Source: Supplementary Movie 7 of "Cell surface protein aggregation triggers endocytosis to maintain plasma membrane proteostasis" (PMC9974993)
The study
The authors add BS4, a biparatopic antibody with four binding sites that recognises two sites on the receptor HER2, to cultured cells and study how it is taken up.

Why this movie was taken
It is part of the live imaging of the cell surface during exposure to BS4. SkBr3 human breast cancer cells express GPI-anchored GFP, marking the plasma membrane (green). BS4 labelled with DyLight-650 is magenta; imaging began immediately after its addition. It is one 3D view made from z-stacks (300 nm steps, 3.6 µm deep), stated as one every 10 s. The viewpoint and zoom change: the scale bar reads 3 µm at first and 2 µm at the end. The printed clock runs from 0 to about 55 s.

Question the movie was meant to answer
How does the plasma membrane move after BS4 is added, and where is the antibody relative to it over time?

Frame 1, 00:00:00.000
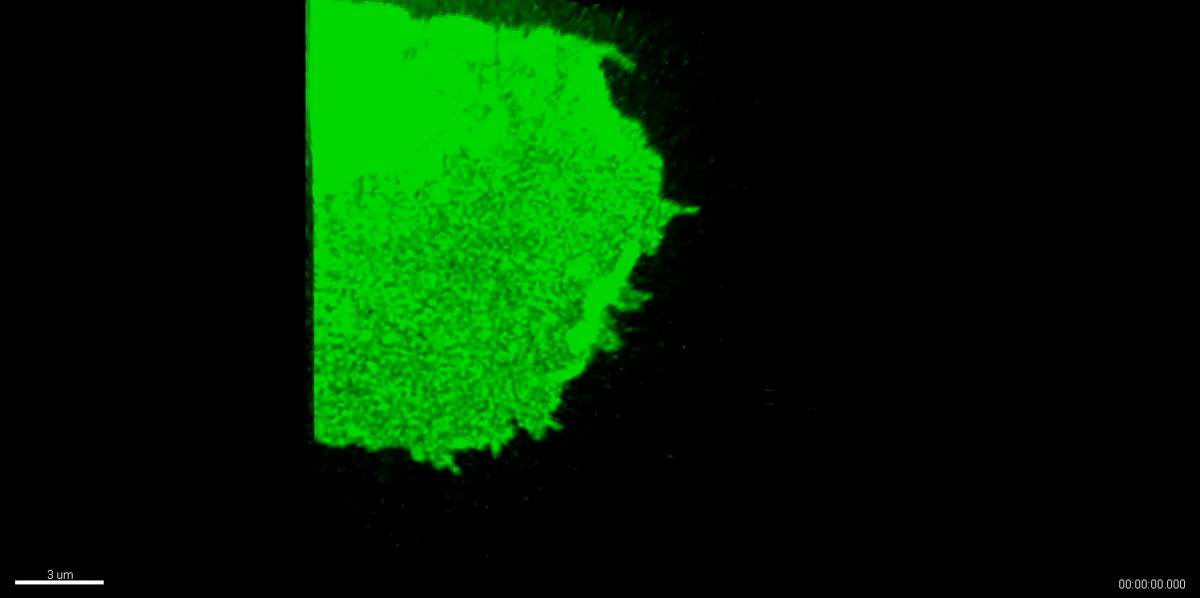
This is the periphery of a SkBr3 breast cancer cell, its plasma membrane marked by GFP held in the outer leaflet by a GPI anchor. The marker has no cytoplasmic tail, so it reports where the membrane goes without binding actin directly; cortical actin beneath pushes out ruffles and filopodia. SkBr3 cells are known to carry very many HER2 receptors, which in breast cancer cells concentrate on ruffles and other protrusions and resist internalisation (PMC5378417). BS4 has four binding sites for two HER2 epitopes, so it can bridge neighbouring receptors into large clusters. The experiment asks whether the membrane reorganises as the antibody binds, and where antibody sits relative to any moving folds.

At time zero the cell is spread, with a continuous membrane sheet and a ragged free margin bearing short spikes, including one slender, filopodium-like projection. A dense strip along part of that margin is probably a ruffle or folded edge where membrane overlaps, already present at the start. The fine mottling elsewhere may reflect small surface relief or noise, and the uniform area toward the cell interior is saturated, hiding any structure there. No BS4 signal is discernible, but its channel may simply not be drawn, so this view cannot tell whether antibody has begun to bind. One frame cannot show movement.

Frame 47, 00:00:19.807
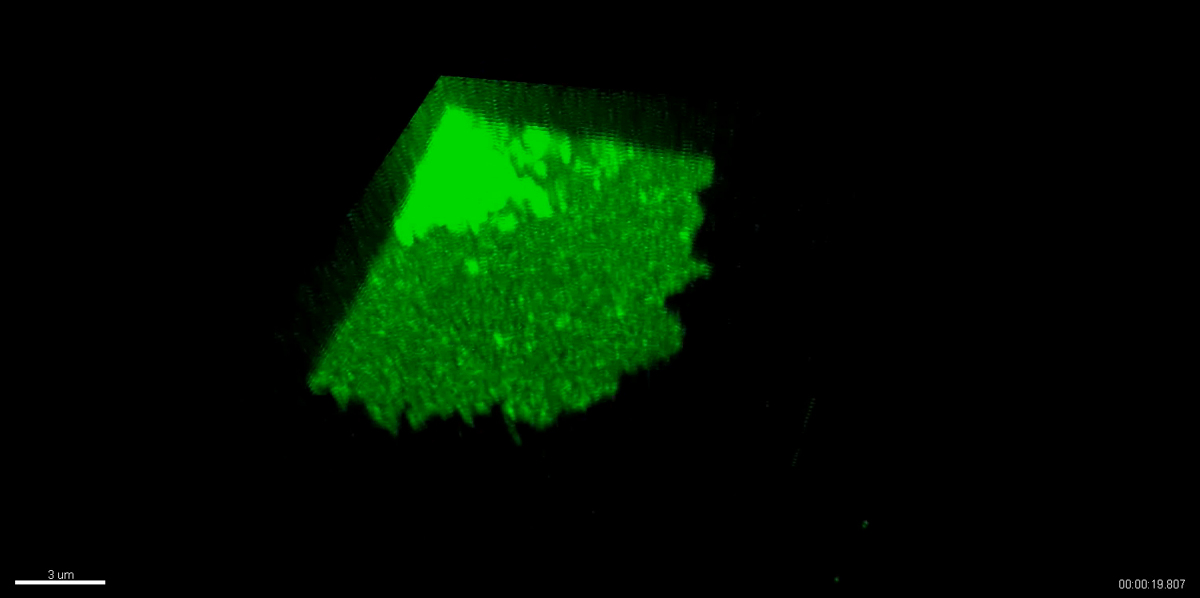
The cell edge is actively remodelling over a little more than three minutes, because each clock second stands for one stack and stacks are 10 s apart. In the early stacks a thin lobe of lamella reaches out past the dense marginal strip and is then drawn in, so that by about 100 s the strip forms a curled rim along a concave stretch of edge. It breaks up by about 140 s and is reduced to a compact spot by about 155 s. That transience supports the earlier ruffle reading: actin probably lifted and folded the edge inward, then the fold collapsed or merged with the lamella as its actin disassembled. Slender projections briefly remain outside the retracted edge, and by about 190 s a broad lobe lies near there, suggesting the lamella spread again. The original filopodium shortens to a blunt tip while spikes change elsewhere.

Rounded lobes emerge at the border of the saturated interior, and small GPI-GFP spots dot the sheet; these may be folds or microvilli, but the tilting view and overall dimming could unmask them. BS4 is not displayed, so antibody may already be on these folds, and the motion cannot be attributed to HER2 crosslinking; SkBr3 cells in this study also ruffle before BS4 is added.

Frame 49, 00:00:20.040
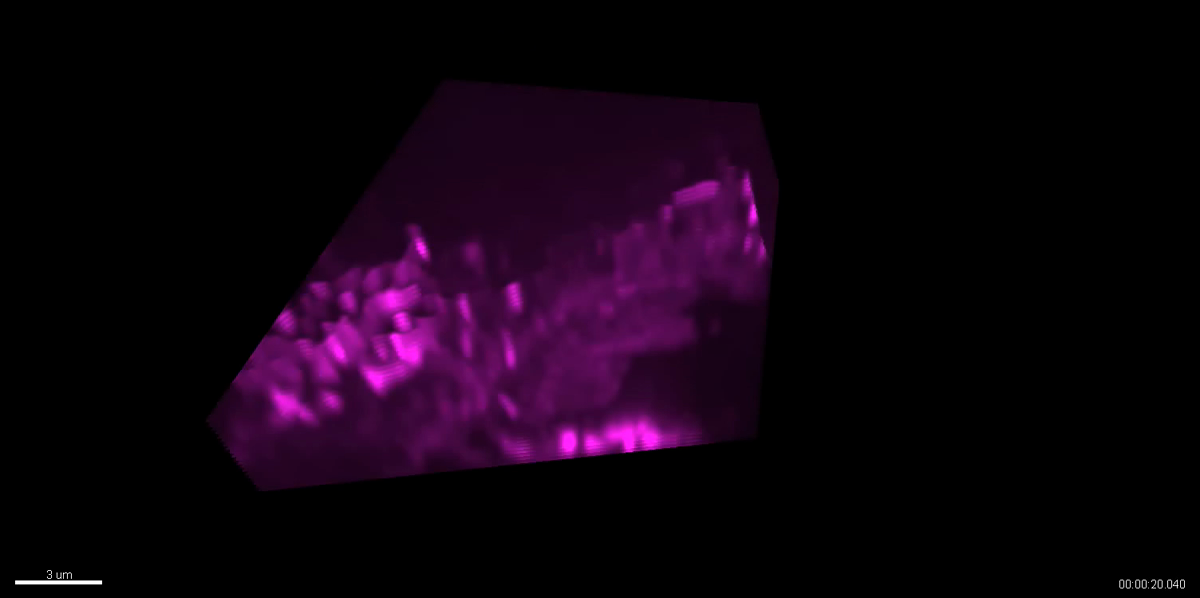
BS4 is already on the cell surface and unevenly distributed about 200 s into imaging. The display swaps GPI-GFP for BS4 from one stack to the next, and the membrane signal vanishes completely at the same moment, so this is a change of channel rather than a sudden arrival of antibody; BS4 may have been on the surface for some time.

A dim BS4 film broadly matches the lamella seen with GPI-GFP, including part of its free edge, consistent with HER2 spread across the sheet. Much brighter patches and short rods stand out, densest in a crowded group at one side of the cell, some around dark gaps. These could be crosslinked HER2 clusters, or ruffles and microvilli where receptor-rich membrane stacks up; axial blur may stretch spots into rods. The area matching the saturated cell interior is comparatively dark, so antibody favours the periphery here. A bright row beyond the lamella lies outside any GPI-GFP signal and probably belongs to a neighbouring cell that lacks GFP, as could parts of the crowded group.

Without GPI-GFP alongside, neither co-localisation nor uptake can be judged.

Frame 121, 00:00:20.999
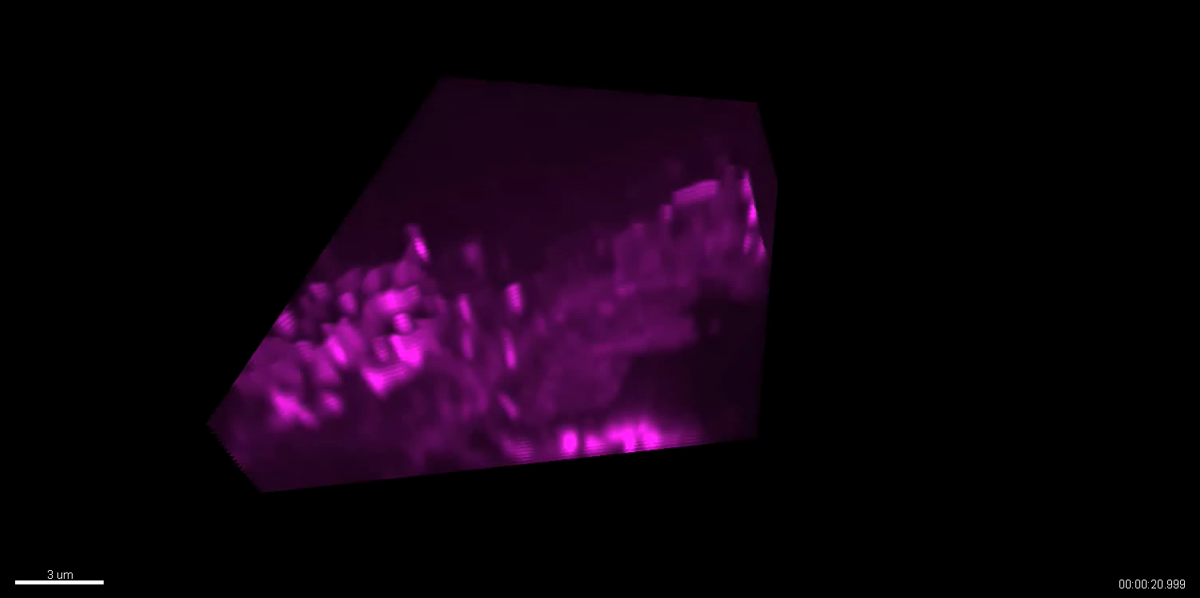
The BS4-labelled surface does not visibly change: every bright patch, rod and dark gap in the crowded group keeps its shape, spacing and relative brightness, as do the dim film over the lamella and the bright row beyond it. Only the viewpoint and zoom shift slightly.

This says little about how firmly the receptors are held. The clock advances by less than a second and then stops at 20.999, while stacks are stated as 10 s apart, so this is probably one stack, or an interpolation between near-identical stacks, shown from a wobbling view. Receptors cross-linked by BS4 would be expected to diffuse more slowly than free HER2, but a held stack would look just as still. The unchanged pattern does show that the patches are not flicker from one displayed frame to the next, though it cannot separate HER2 clusters from receptor-rich folds, and no uptake is seen.

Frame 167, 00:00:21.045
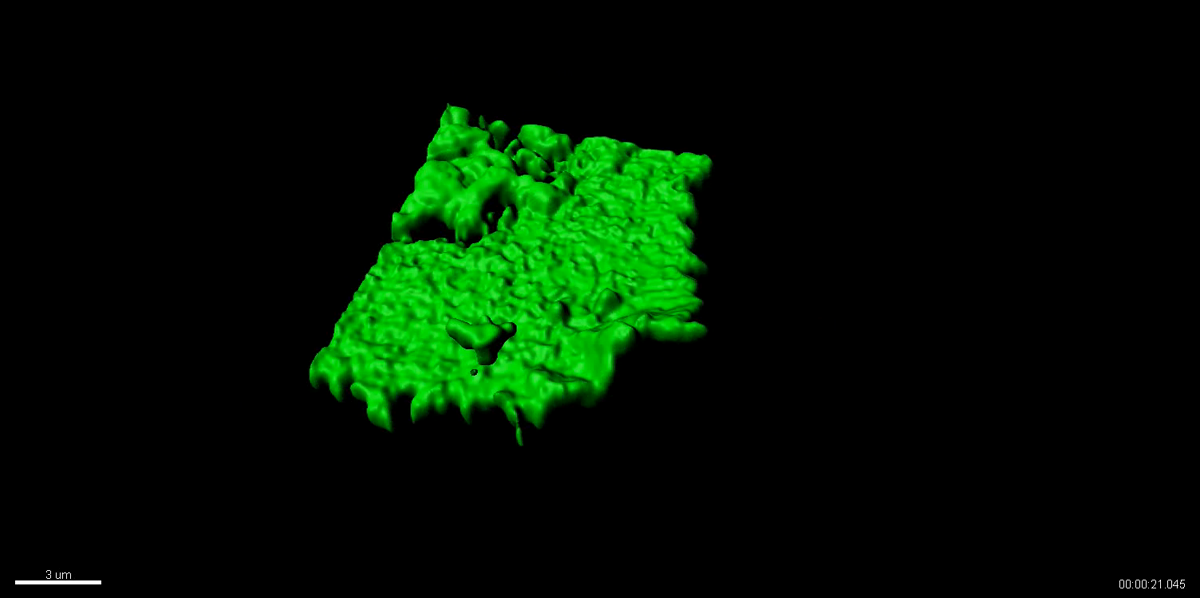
The cell margin has kept remodelling while it was out of view. When GPI-GFP returns, one stack after it was last shown, the notch in the margin has filled and the neighbouring lobe has drawn back into a concave edge, a change within about 10 s that fits fast actin turnover at a lamellar edge. The sheet then holds still while one stack is displayed. As the clock passes 21 the next stack appears, now drawn as a thresholded surface, so changes at this moment mix one 10 s step with the new rendering.

The cell's lamella appears as a finely wrinkled sheet with tooth-like protrusions and a ridge or overlapping lip near the concave edge, probably small actin-supported folds. The formerly saturated interior resolves into tall, rounded, partly arched bodies with gaps, which supports the lobes noted earlier as real structure. They could be large dorsal folds, but intracellular GPI-GFP pools are also possible. BS4 was dim over this region in a nearly matching view, so abundant membrane signal does not by itself predict bright antibody.

A hollow in the lamella, containing a raised lump, resembles an opening or cup. It has no clear counterpart in the preceding stack, so it may be a threshold gap or a very new feature, and is not evidence of uptake. BS4 is not displayed.

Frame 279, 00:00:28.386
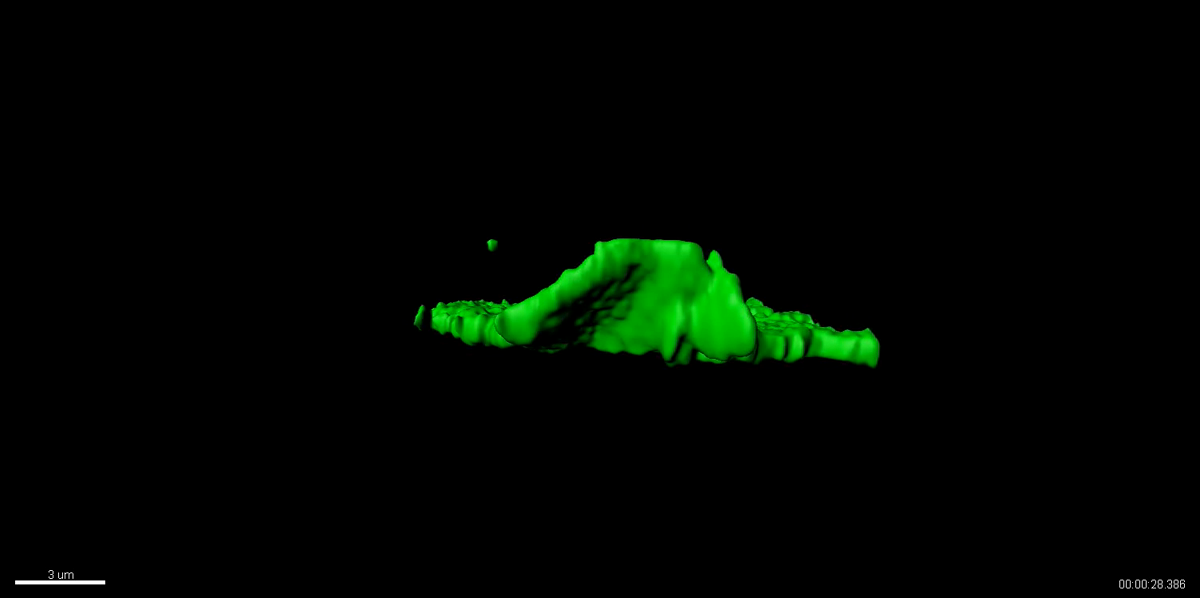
The cell margin is lifting into a large ruffle, over about 70 s. The lip beside the concave edge rises first, with a separate sheet beneath it by stack 24; at stack 25 it stands as a narrow wall already reaching the top of the imaged volume, and by stack 28 it has broadened into an arched curtain. Tilting to an edge-on view exaggerates the relief, but the lip visibly lifts before the view is fully side-on. The fold spans nearly the whole stack, and its flat crest is probably cut off by the stack's ceiling. Rac- and Arp2/3-driven actin assembly probably pushes it up, as in other ruffling cells.

Meanwhile, one tall body over the interior stands apart in stack 25 and is cut down to a speck in stack 26, perhaps as a mobile GPI-GFP pool shifts or its signal drops below threshold. The other interior bodies pass behind the lamella as the view lowers, so their fate cannot be judged. The hollow is gone by the next stack, about 10 s after it appeared, without showing uptake.

In other cells, such ruffles can fold back and seal into macropinosomes. This one remains open, and with BS4 not displayed, neither its location nor its causal role can be judged.

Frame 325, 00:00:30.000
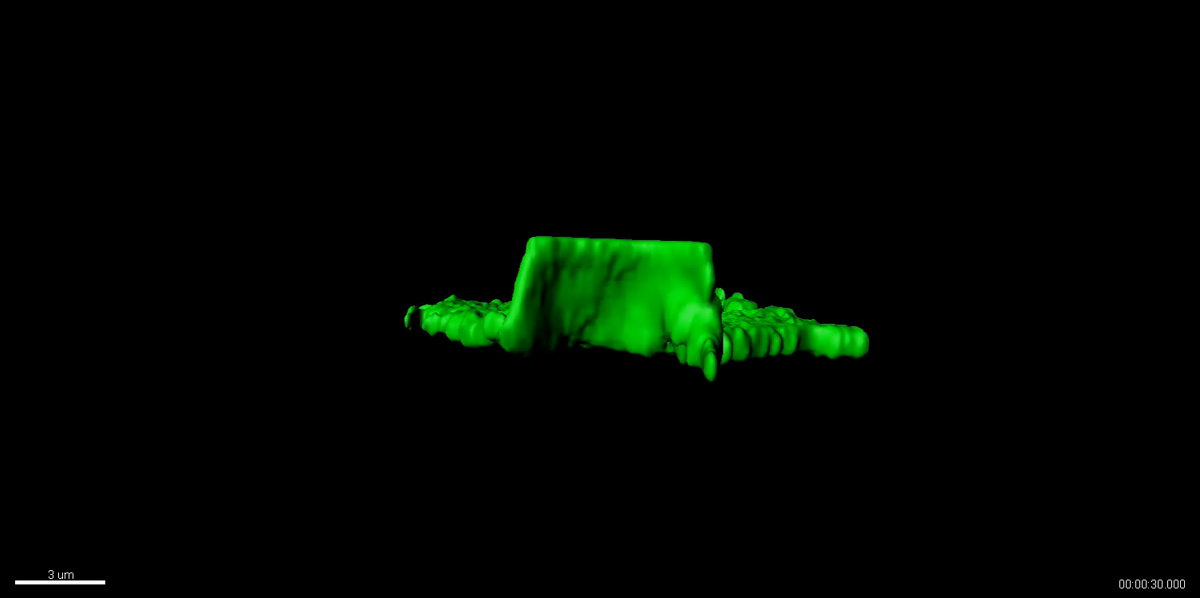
The ruffle is widening into a tall, continuous wall, so more of the raised margin now reaches the top of the imaged volume. It changes in two steps, one per stack: it broadens abruptly at stack 29, then steepens on its sloping flank at stack 30. The flat crest grows from roughly 3 to 6 µm, but the true upper edge is probably still cut off. The adjacent flap is replaced by the wall's steep end, with a small pocket and a tapered spur at its base. The flap may have joined the wall, and the pocket later gives way to ridges without showing a sealed vesicle.

With 10 s between stacks, the stretch of wall reaching the ceiling lengthens by about 0.13 µm/s, a plausible pace for branched-actin growth, although it records where the wall meets the ceiling rather than the advance of its true edge. The last interior speck disappears. BS4 remains undisplayed, so its role is untested.

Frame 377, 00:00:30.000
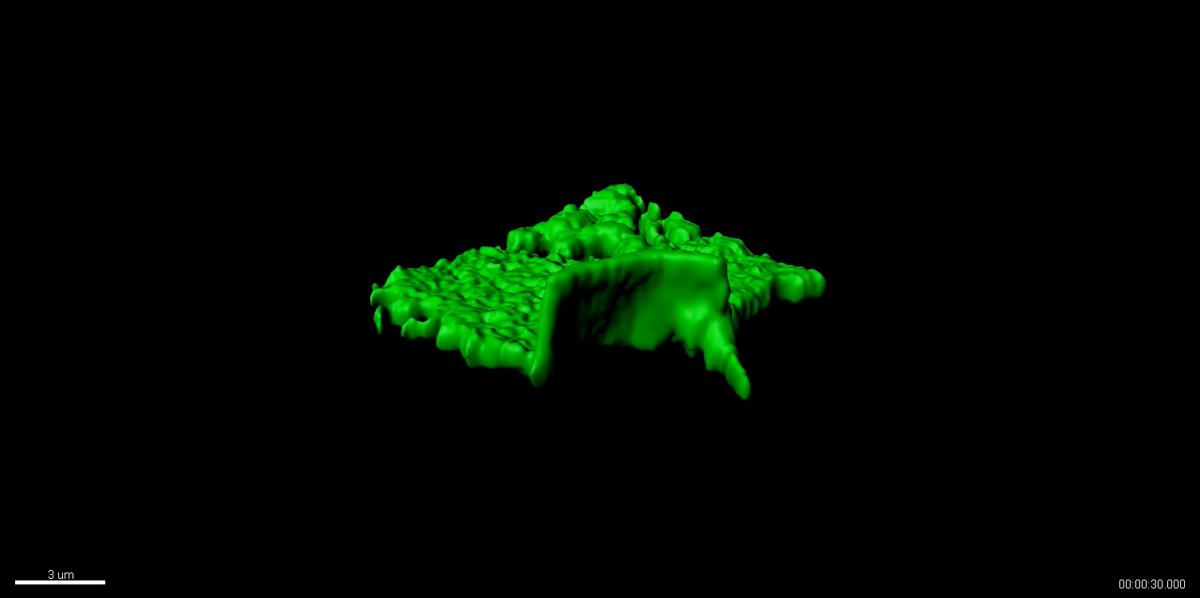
The cell shows no membrane movement here: the clock stays at 30.000 and GPI-GFP keeps the same wrinkles and edges while the view rises. The new angle clarifies the ruffle's architecture. The wall curves around the concave cell margin, its middle set back and its two ends reaching forward, one tapering into a spur. It looks like an open half-cup facing away from the lamella, with no visible floor or lid, so it has not sealed into a macropinosome. Branched actin probably supports this curved sheet, and its even crest still fits clipping at the top of the stack.

Behind it, the interior's lobed bodies come back into sight without time advancing, so the tall wall and the low view had merely hidden them. Whether they are surface folds or internal GPI-GFP pools remains open. BS4 is not displayed, so its position on the ruffle is still unknown.

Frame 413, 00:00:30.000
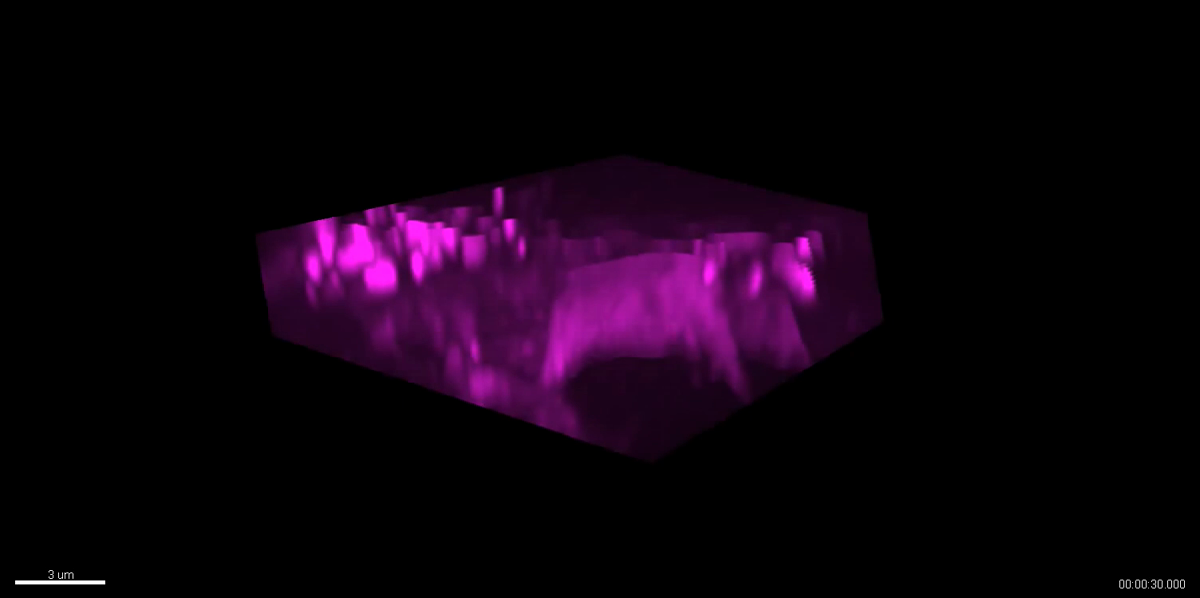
The raised ruffle carries BS4 across its whole face. With the clock still at 30.000 and the view nearly unchanged, antibody traces the same arched wall, crest and tapering spur as the GPI-GFP surface, so HER2-bound antibody coats the lifted fold. BS4 on the wall is moderate and mostly even, brighter than the lamella film, probably because a fold stacks two membrane layers and is seen along its height. The open space before it stays dark, so free antibody adds little here and no trapped pocket of BS4 is evident.

The brightest patches lie mainly away from the wall, and in this stack they outshine it. Many stand as tall columns, some cut flat at the stack's ceiling, above or beyond the thin GPI-GFP lamella. That suggests that many belong to overlying or adjacent cells that lack GFP, though HER2 clusters or microvilli on this cell remain possible. Their brightness therefore says little about how antibody is shared between the ruffle and the rest of this cell.

Nothing moves during this hold, and co-localisation does not show that BS4 triggered the ruffle.

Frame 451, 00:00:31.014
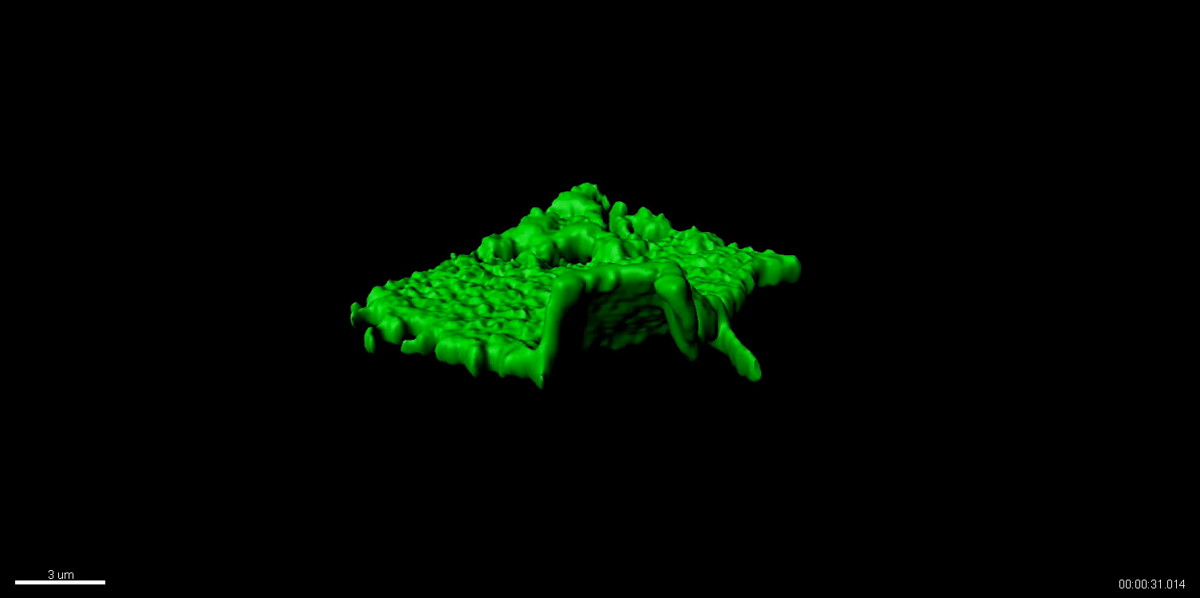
The ruffle is reorganising, and it appears to be gaining a second arm. GPI-GFP changes in a single step as the clock reaches 31, one 10 s stack after the last. Two narrow, strap-like folds now stand forward near the spur, facing the original wall. The wall itself keeps much of its length, but its broad flat crest becomes a shorter, slightly lower, lumpy rim, and the arched bodies behind show more clearly although the view barely changes. Its smooth face is replaced by a set-back, wrinkled surface.

Branched actin probably raises the new straps, turning the end of the fold so that the half-cup begins to curve round. The altered face could mean that part of the sheet sank back or curled over as its actin turned over. Alternatively, thin membrane fell below the surface threshold, so the wrinkled area may be the lamella's underside seen through a gap.

The straps could be folds preceding closure, but the space stays open and no macropinosome is visible. BS4 is not displayed, so whether it follows these folds is unknown.

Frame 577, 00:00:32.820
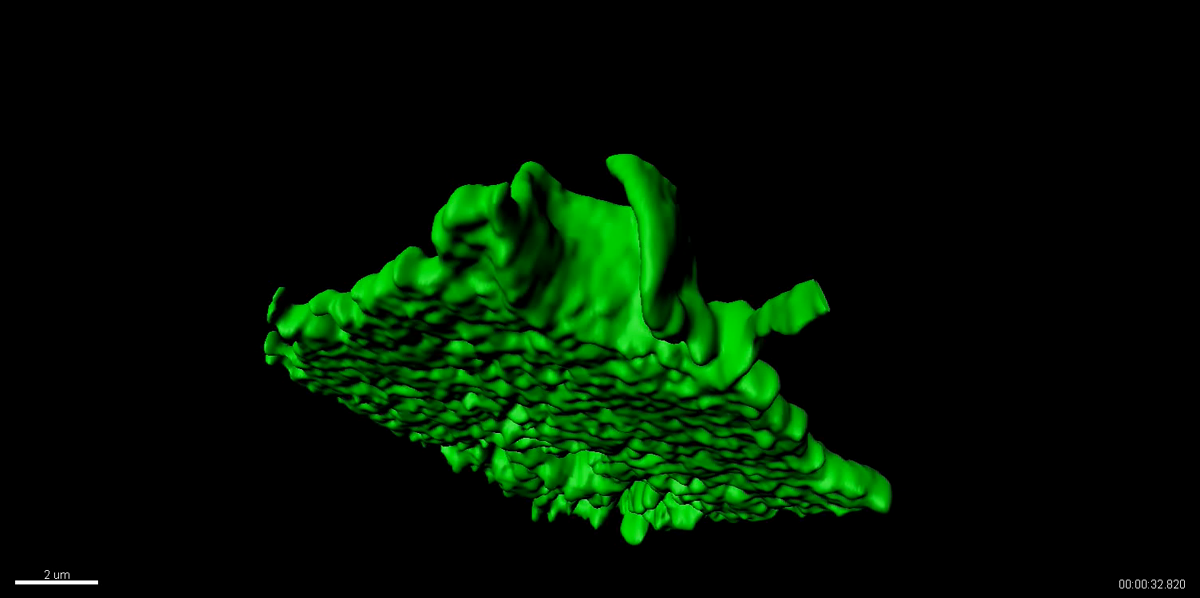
The ruffle presents a continuous, smooth wall and one end of it is curling inward. In one step as the clock reaches 32, the lumpy form of GPI-GFP gives way to a smooth face with a level crest, still probably clipped at the stack's ceiling. A 10 s interval is long enough for the sheet to have dipped and regrown, but thin membrane may simply have crossed the surface threshold again.

The separate straps near the spur are replaced by one broad, slanting flap that overlaps the wall's face, perhaps by merging as actin pushed the sheet's edge around. Wall and flap now form two facing arms. Such curling can precede macropinosome closure, but the half-cup remains open at its front, with no sealed vesicle visible.

For the rest of this interval only the view changes, swinging beneath the cell. The lamella's underside is wrinkled and shows no clear large invagination below the wall. Its fine wrinkles may partly be thresholded noise. BS4 is not displayed.

